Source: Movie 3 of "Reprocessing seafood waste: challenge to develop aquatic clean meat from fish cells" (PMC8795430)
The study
The authors grew a fibroblast-like cell line (deSc) from fin tissue of the thread-sail filefish Stephanolepis cirrhifer, and test how the cells respond to different culture media, sera and flask coatings, without genetic manipulation, with cultured fish meat in mind.

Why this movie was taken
It follows deSc cells in the condition with the fewest culture factors. By the methods, cells were seeded in L-15 medium with 10% fetal bovine serum, washed with PBS 24 h later, and switched to L-15 alone (no serum) in a non-coated flask, at 25 °C without CO2. It is a single greyscale transmitted-light view; no stain or fluorescent marker is described. The methods give one photograph every 60 s; the file repeats frames, so the real time per frame and total duration are unsure. No clock or scale bar is visible in the frames shown; the text gives cell size as about 20–50 µm. The corner text is a copyright mark.

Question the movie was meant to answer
What happens, if anything, to the shape, arrangement and behaviour of the cells in medium without serum?

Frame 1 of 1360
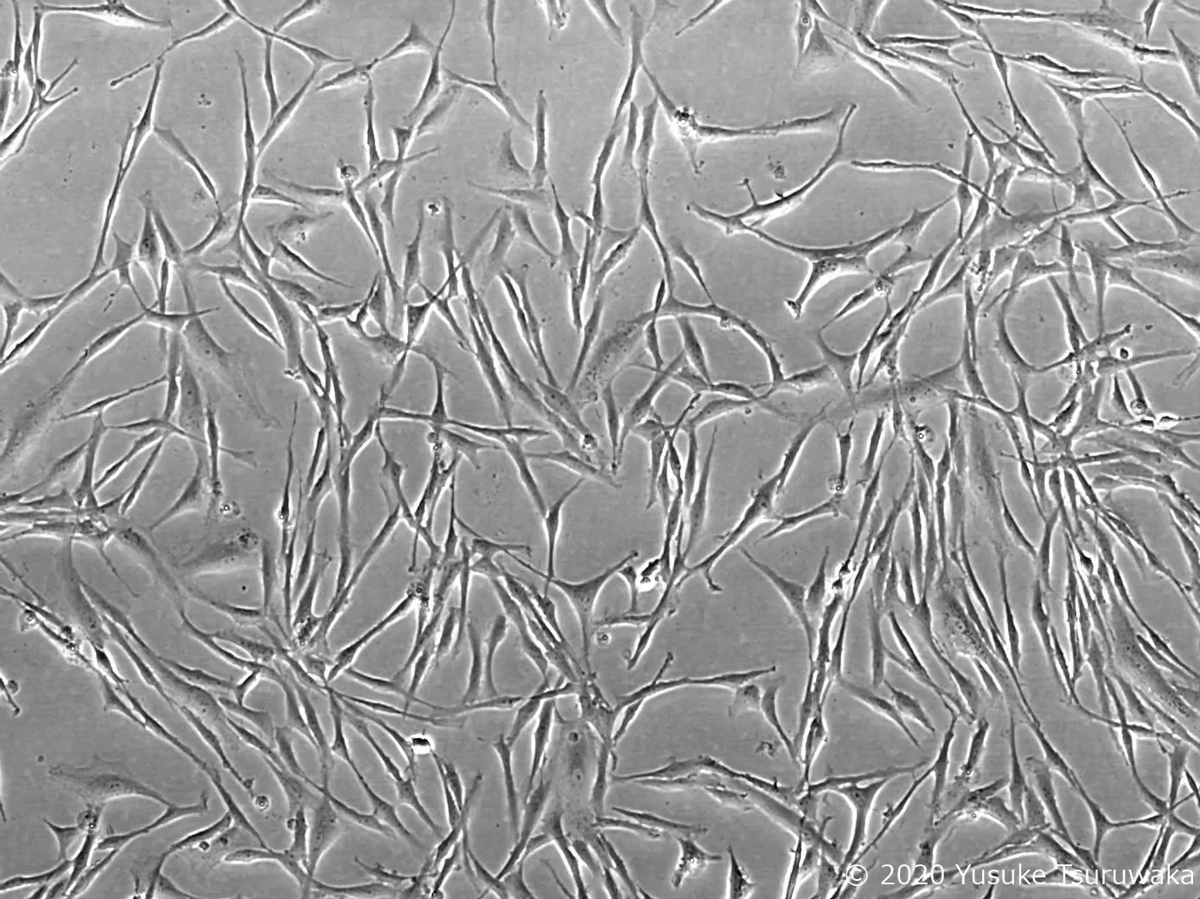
The deSc cells are fibroblast-like cells from filefish fin, living attached to bare plastic. Fibroblasts generally hold their shape by balancing actomyosin contraction against integrin adhesions, while microtubules support their long processes. Serum normally supplies adhesion proteins such as fibronectin and vitronectin, growth factors, and lipids such as LPA that drive Rho-dependent contractility. These cells attached and spread in 10% serum before being moved to L-15 alone, so the movie asks what they do with nutrients but no fresh serum signals, relying on proteins already adsorbed or ones they secrete themselves.

At the start the population is well attached and subconfluent. Most cells are slender spindles with two tapering processes; some are three-pointed, and a few are broad, thin and flat, with granular cytoplasm around the nucleus. Neighbours touch tip to tip, forming a loose mesh around bare plastic, and where they are denser they lie side by side in parallel streams, as crowded fibroblasts commonly do through contact guidance. The narrow bodies may already reflect reduced spreading without serum, but one frame cannot separate that from the line's usual form. The few compact, strongly refractile cells could be rounding for division, detaching or dying; only later frames can tell.

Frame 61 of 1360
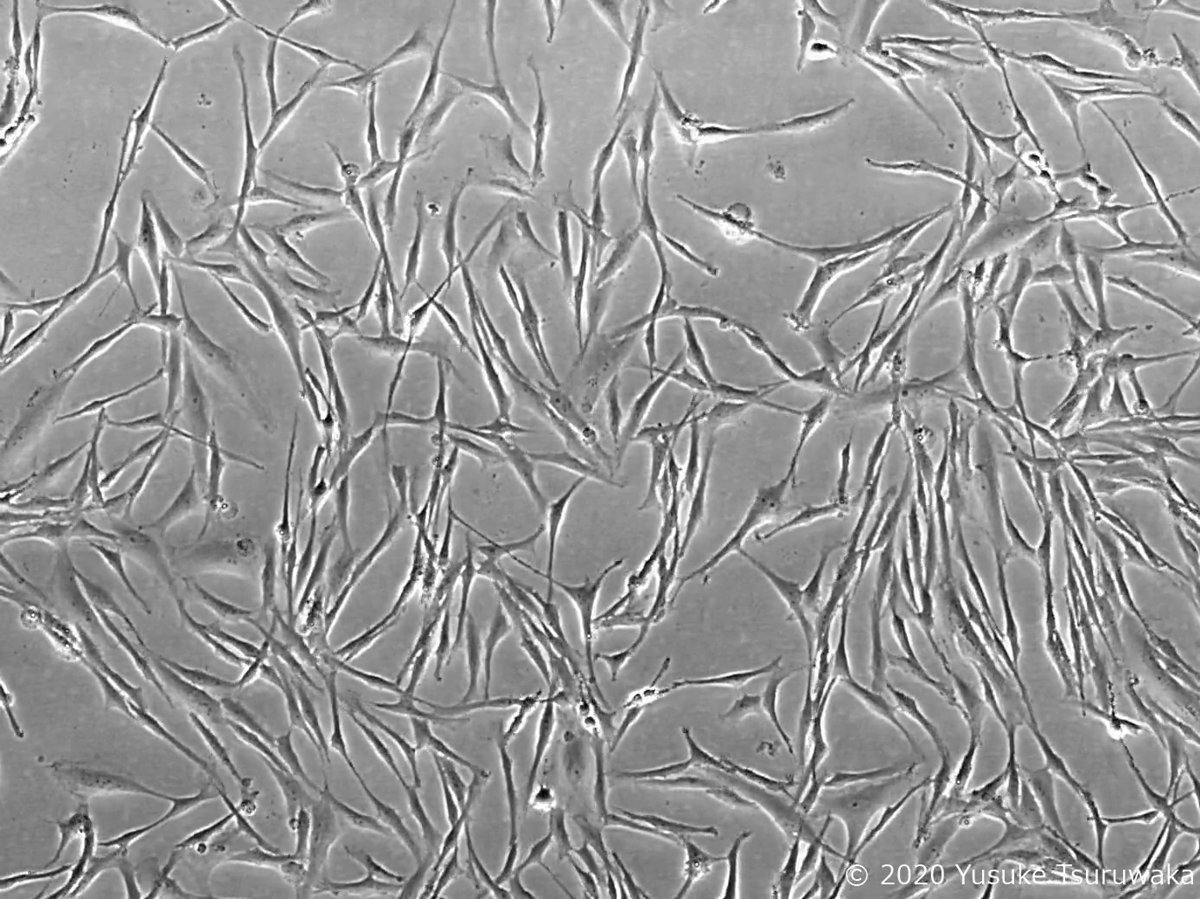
The deSc cells are still moving and dividing without serum. Several spindles shorten gradually into compact, refractile bodies; in the dense parallel stream and the mesh some of these become two adjoining bodies on thin fibres, and the brightness fades as slender cells spread there again. That sequence fits mitotic rounding, cytokinesis and re-spreading, and it answers the earlier question for at least some of the refractile cells, since dying cells would not be expected to flatten again. Chromosomes are not visible, so division is inferred from shape. Cells already committed to the cycle before serum removal could probably finish it, though autocrine factors may also help.

One cell meets a different end. A long-armed, branched cell lying against the free arm of the arched cell, at the edge of the bare area, first draws in a small side arm, then loses all its processes at once and collapses into a bright, ragged body. That body turns granular with a pale bleb and stays put without pairing or spreading, so death by blebbing is more likely than rounding for division. Most other cells stay attached, and the mesh and broad flat cells persist, so adhesion is holding.

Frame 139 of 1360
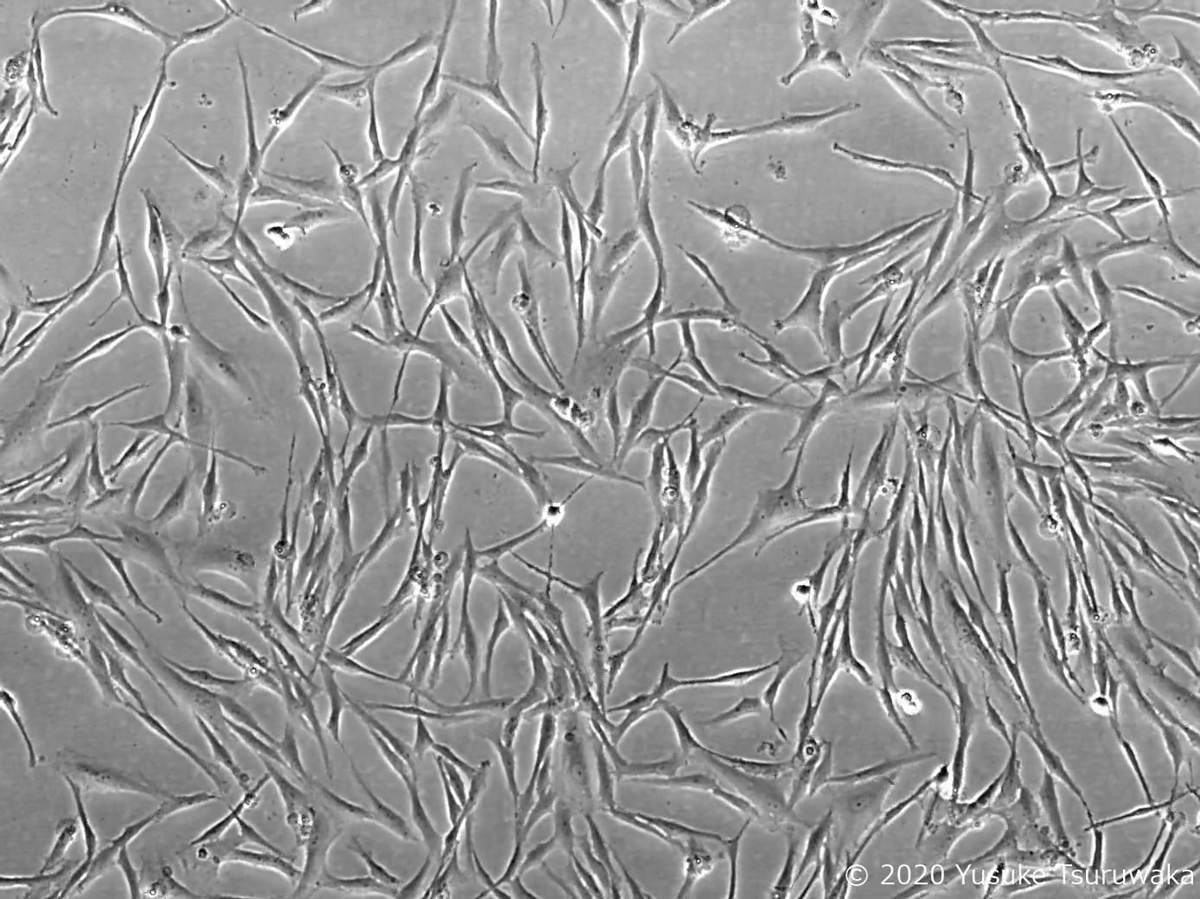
The deSc cells are both dividing and dying without serum, and tempo now helps to separate the two fates. In the commoner one, a cell rounds gradually into a smooth, refractile body, holds on by beaded retraction fibres, becomes two adjoining bodies and flattens into spread cells. A broad cell at the upper edge, one in the right-hand mesh, one at the junction below the arched cell and others in the streams follow this order, so the division reading gains strength.

In the other fate, a spindle collapses abruptly into a ragged, bright body, then loses that brightness and becomes a granular remnant, some with a pale bleb, which stays put instead of re-spreading. At least two spindles in the dense right-hand stream and a branched cell near the upper right end this way. That order suggests apoptosis: actomyosin contraction, blebbing, then loss of membrane integrity, plausibly because serum survival signalling through PI3K-Akt has fallen, as reported for serum-deprived mammalian skin fibroblasts (PMC5356702). Without a caspase or membrane-permeability marker, the death pathway remains a guess.

Beside the bare areas, a three-pointed cell and a spindle have rounded up, the spindle still tethered by thin fibres. Their fate is still open. Losses are scattered, with no general failure of adhesion.

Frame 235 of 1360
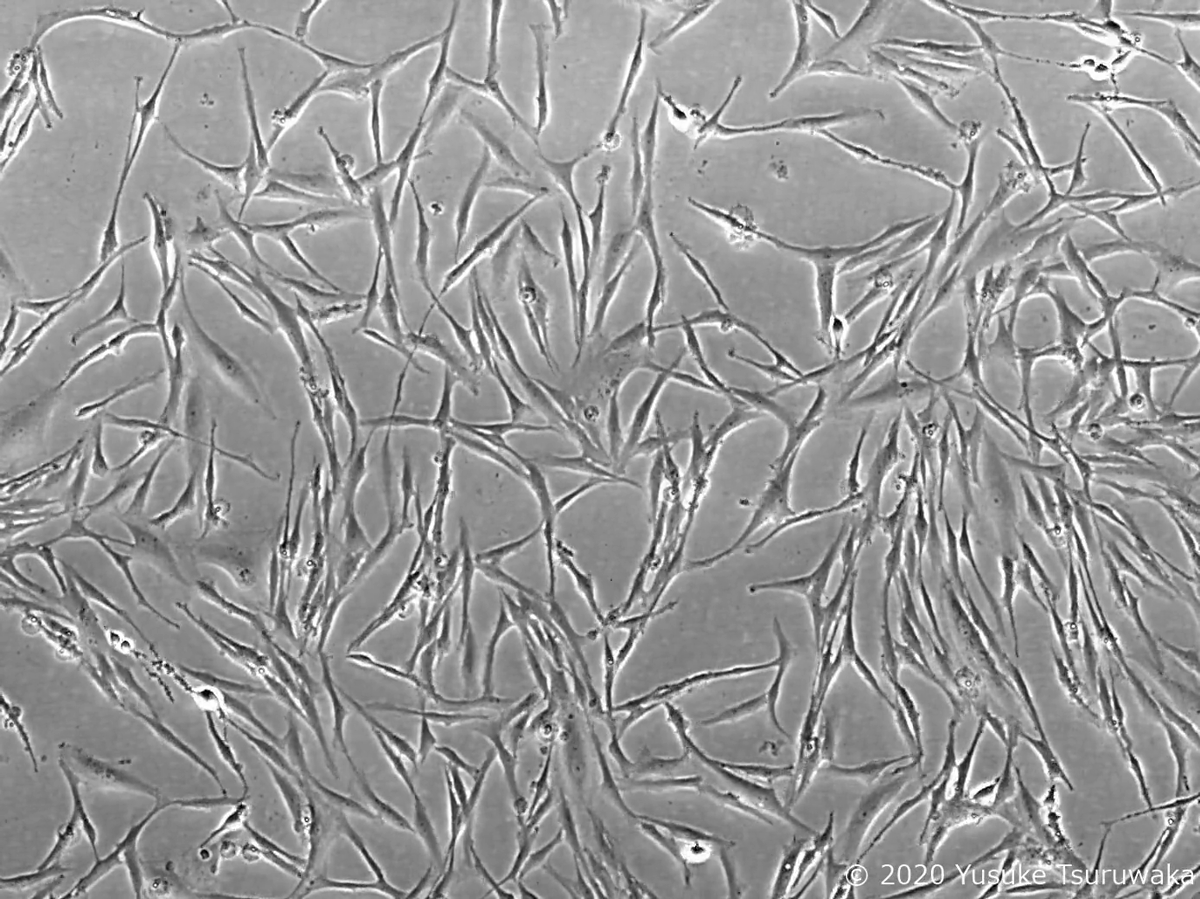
The deSc cells are still dividing in L-15 alone, and the two rounded cells left open before supply good evidence. The tethered spindle and the three-pointed cell each became two adjoining bodies, then lost their brightness as spread cells with processes took their place. A cell in the parallel stream repeated the sequence, rounding on a thin fibre, splitting along that line and flattening into spindles. In other adherent cells, retraction fibres help to position the spindle and carry a memory of the interphase shape through mitosis (PMC7614879); that probably applies here. Whether these cells were committed before serum removal or use autocrine signals remains open.

Division does not always succeed. Near the lower-left edge, a rounded cell becomes two bodies, but instead of flattening both turn within a short time into pale granular spheres that stay side by side, so both daughters probably died as they left mitosis. Newly rounded cells with beaded fibres could still go either way. The surrounding mesh stays attached, so growth and loss coexist without widespread detachment.

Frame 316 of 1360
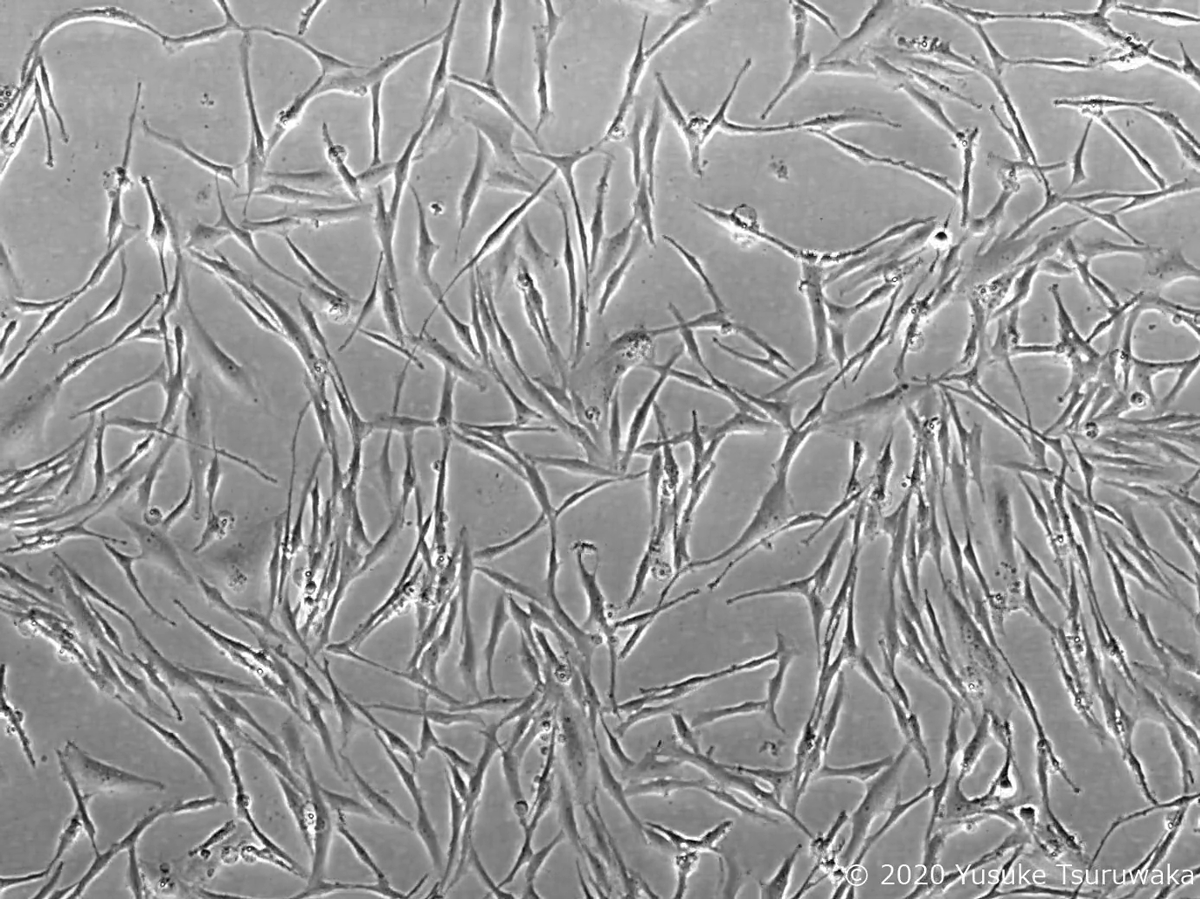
The deSc cells keep dividing asynchronously without serum. At the foot of the T-shaped branch bordering the bare area, a rounded cell becomes two adjoining bodies, which elongate along the stem and leave slender cells side by side. A cell near the top of the dense stream, another within it and a third at the upper edge of the mesh repeat the sequence at different moments. Each pair separates along the line of its old process, so retained fibres probably guide division and re-spreading. The beaded-fibre cell left open earlier lost its brightness, with slender cells now along its track, so it most likely divided too. Divisions have not visibly tapered off, but cells committed before serum removal could still account for them.

Scattered death probably continues: one stream cell turned ragged, then left a granular patch that did not re-spread. A ragged cell near the lower edge remains ambiguous. Most neighbours remain attached, while freshly rounded cells appear beside the bare area.

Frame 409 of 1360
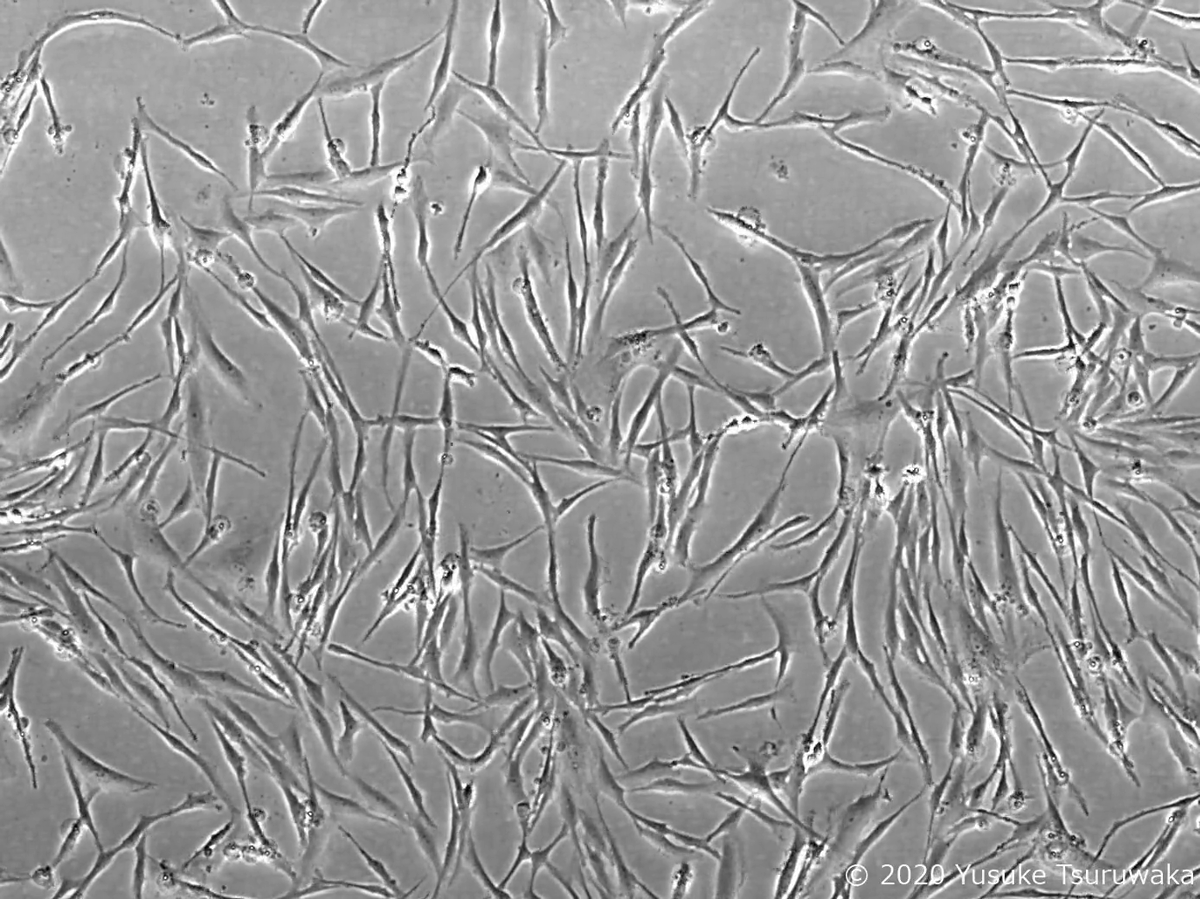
The deSc cells keep dividing while spread cells remodel their contacts. Beside the lower bare area, a horizontal spindle shortens into a refractile body, becomes two bodies in line and flattens again; a cell along the upper bare area follows the same order. The freshly rounded cells left open earlier also give way to slender cells, making division likely there too.

Within the dense stream, a broad flat cell advances a thin fan into the gap beside it. In other fibroblasts, Rac- and Arp2/3-driven actin growth makes such lamellipodia, so this protrusive machinery probably remains active without fresh serum. Elsewhere, the long vertical spindle under the arched cell loses its upper contact and shortens.

At a mesh junction, a branched cell rounds, draws out into a row of bright bodies along its arms and then flattens, which fits division, and a spindle next to it has just rounded in turn. Ragged bodies lie atop the stream; delayed re-spreading or blebbing death both fit. A stream-edge spindle that becomes ragged and leaves a small vesicular clump probably died. Losses remain scattered.

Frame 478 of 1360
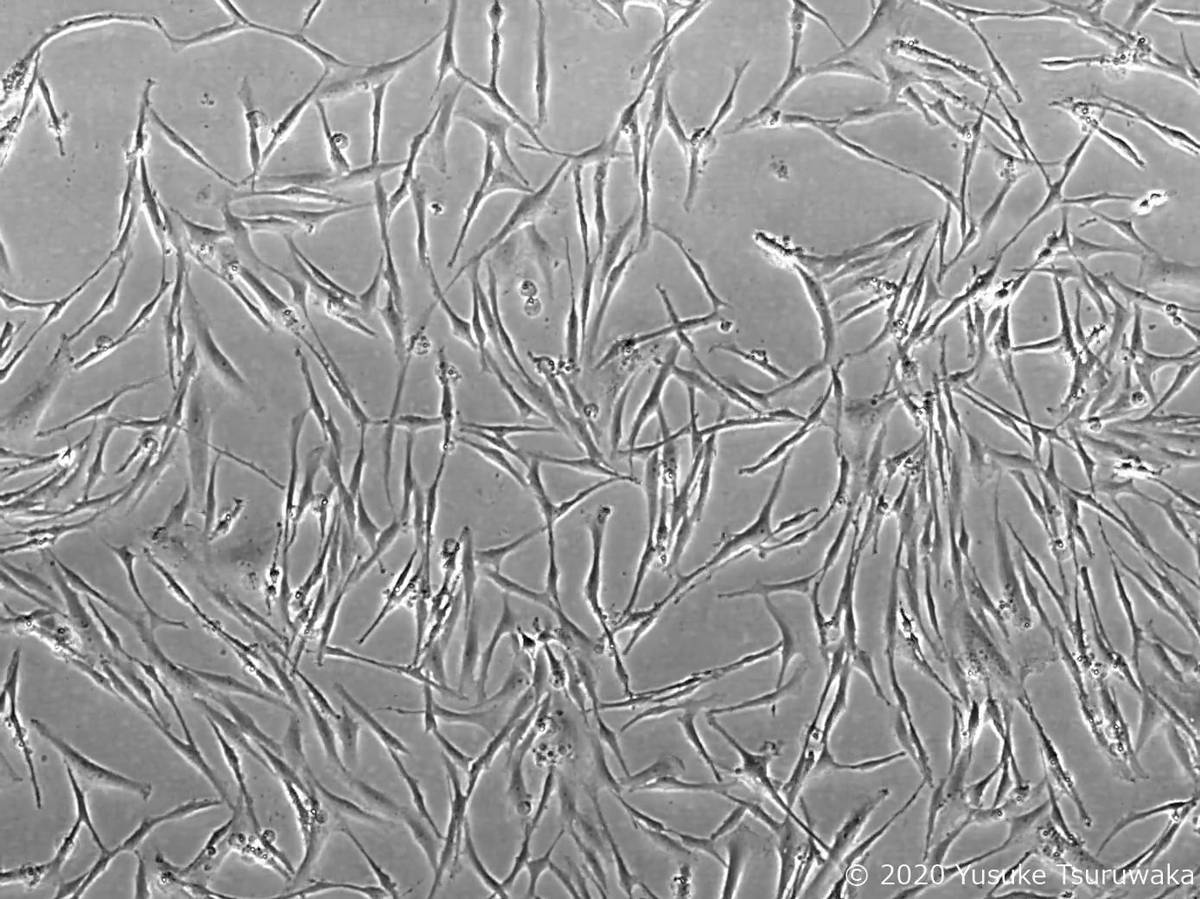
The deSc cells keep dividing without fresh serum. At the upper edge, a vertical spindle rounds on a thin tether, becomes two bodies in line and elongates along its former axis. A cell at the head of the lower central fan rounds, stays compact for a while, then splits into elongated, beaded forms. The spindle that had just rounded at the mesh junction becomes two bodies and flattens along its old axis, as expected of a division. Newly paired bodies near the right edge show that fresh divisions are still occurring. Cells that had passed the serum-dependent part of the cycle before the medium change could still supply all of these, because S phase and G2 normally last hours; persistence alone does not require autocrine signals.

The arched cell's free arm shortens into a bright, beaded end as its attached vesicular body disappears; retraction or rounding of a neighbouring cell could explain this. In the central stream, a spindle compacts and pale vesicles remain, suggesting another death, and near the upper right a long branched cell collapses abruptly into a ragged granular body that does not re-spread. Most of the mesh stays attached, despite local contact losses.

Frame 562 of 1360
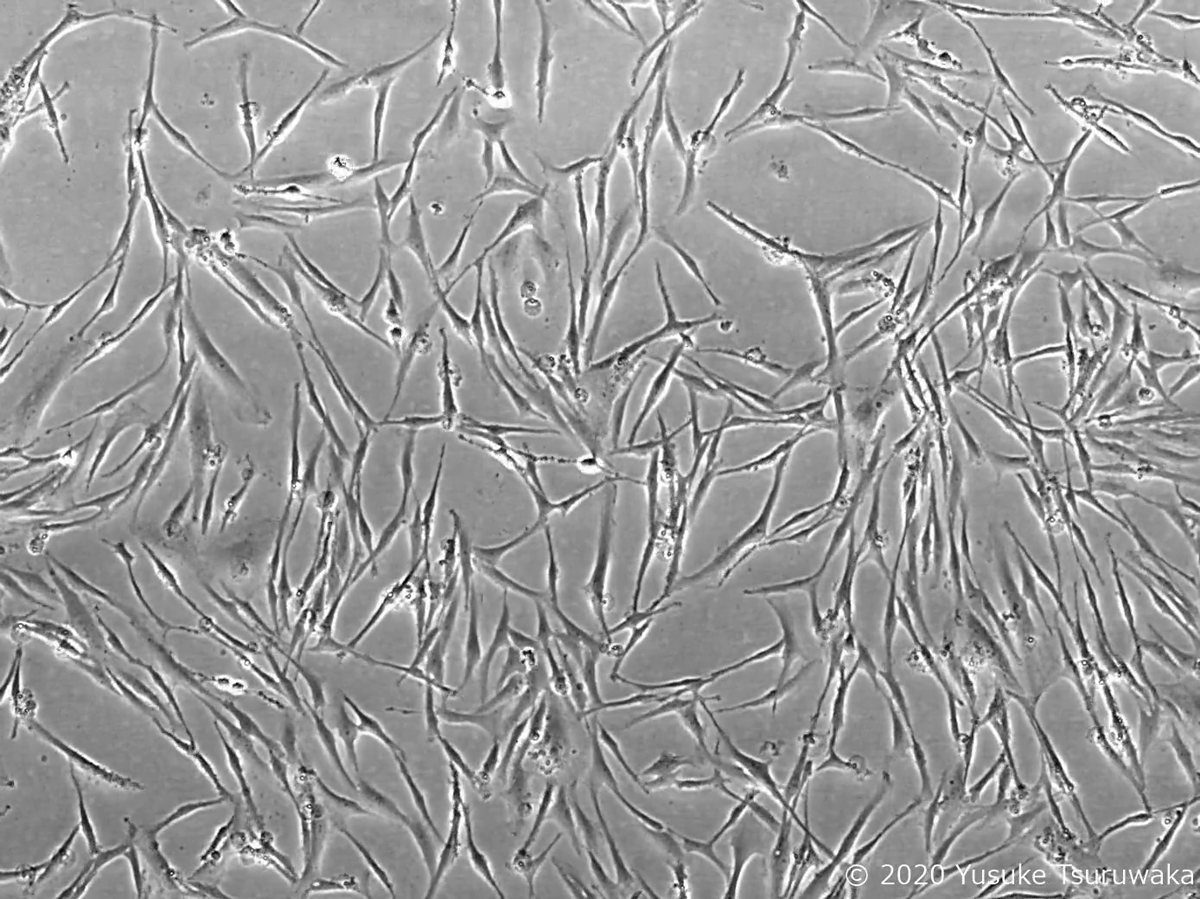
The deSc cells are still dividing and migrating without fresh serum. A three-pointed cell in the upper mesh rounds, becomes two bodies and gives way to separate spread cells, and a cell below the central bare area and another at the branch point beside it follow the same order. New rounded cells and a pair in the lower-left stream show that entry into apparent division has not stopped; cells committed before the medium change or residual growth signals could each explain it.

Spread cells also rebuild their processes. The arched cell sends its beaded arm out into bare space as a long taper, so its earlier shortening was reversible retraction. Near the upper left, a spindle extends its tip to the long curved process as that process loses its old neighbour. The blunt-ended spindle moves its body downward and draws out a thin upper process, as expected when actomyosin and microtubules re-establish polarity.

Death continues beside this. The horizontal spindle along the lower bare area collapses abruptly into a ragged body, dims and stays as a small granular remnant at its neighbour's tip, which fits blebbing death. Vesicular remnants also persist among the central spindles, but the mesh remains attached.

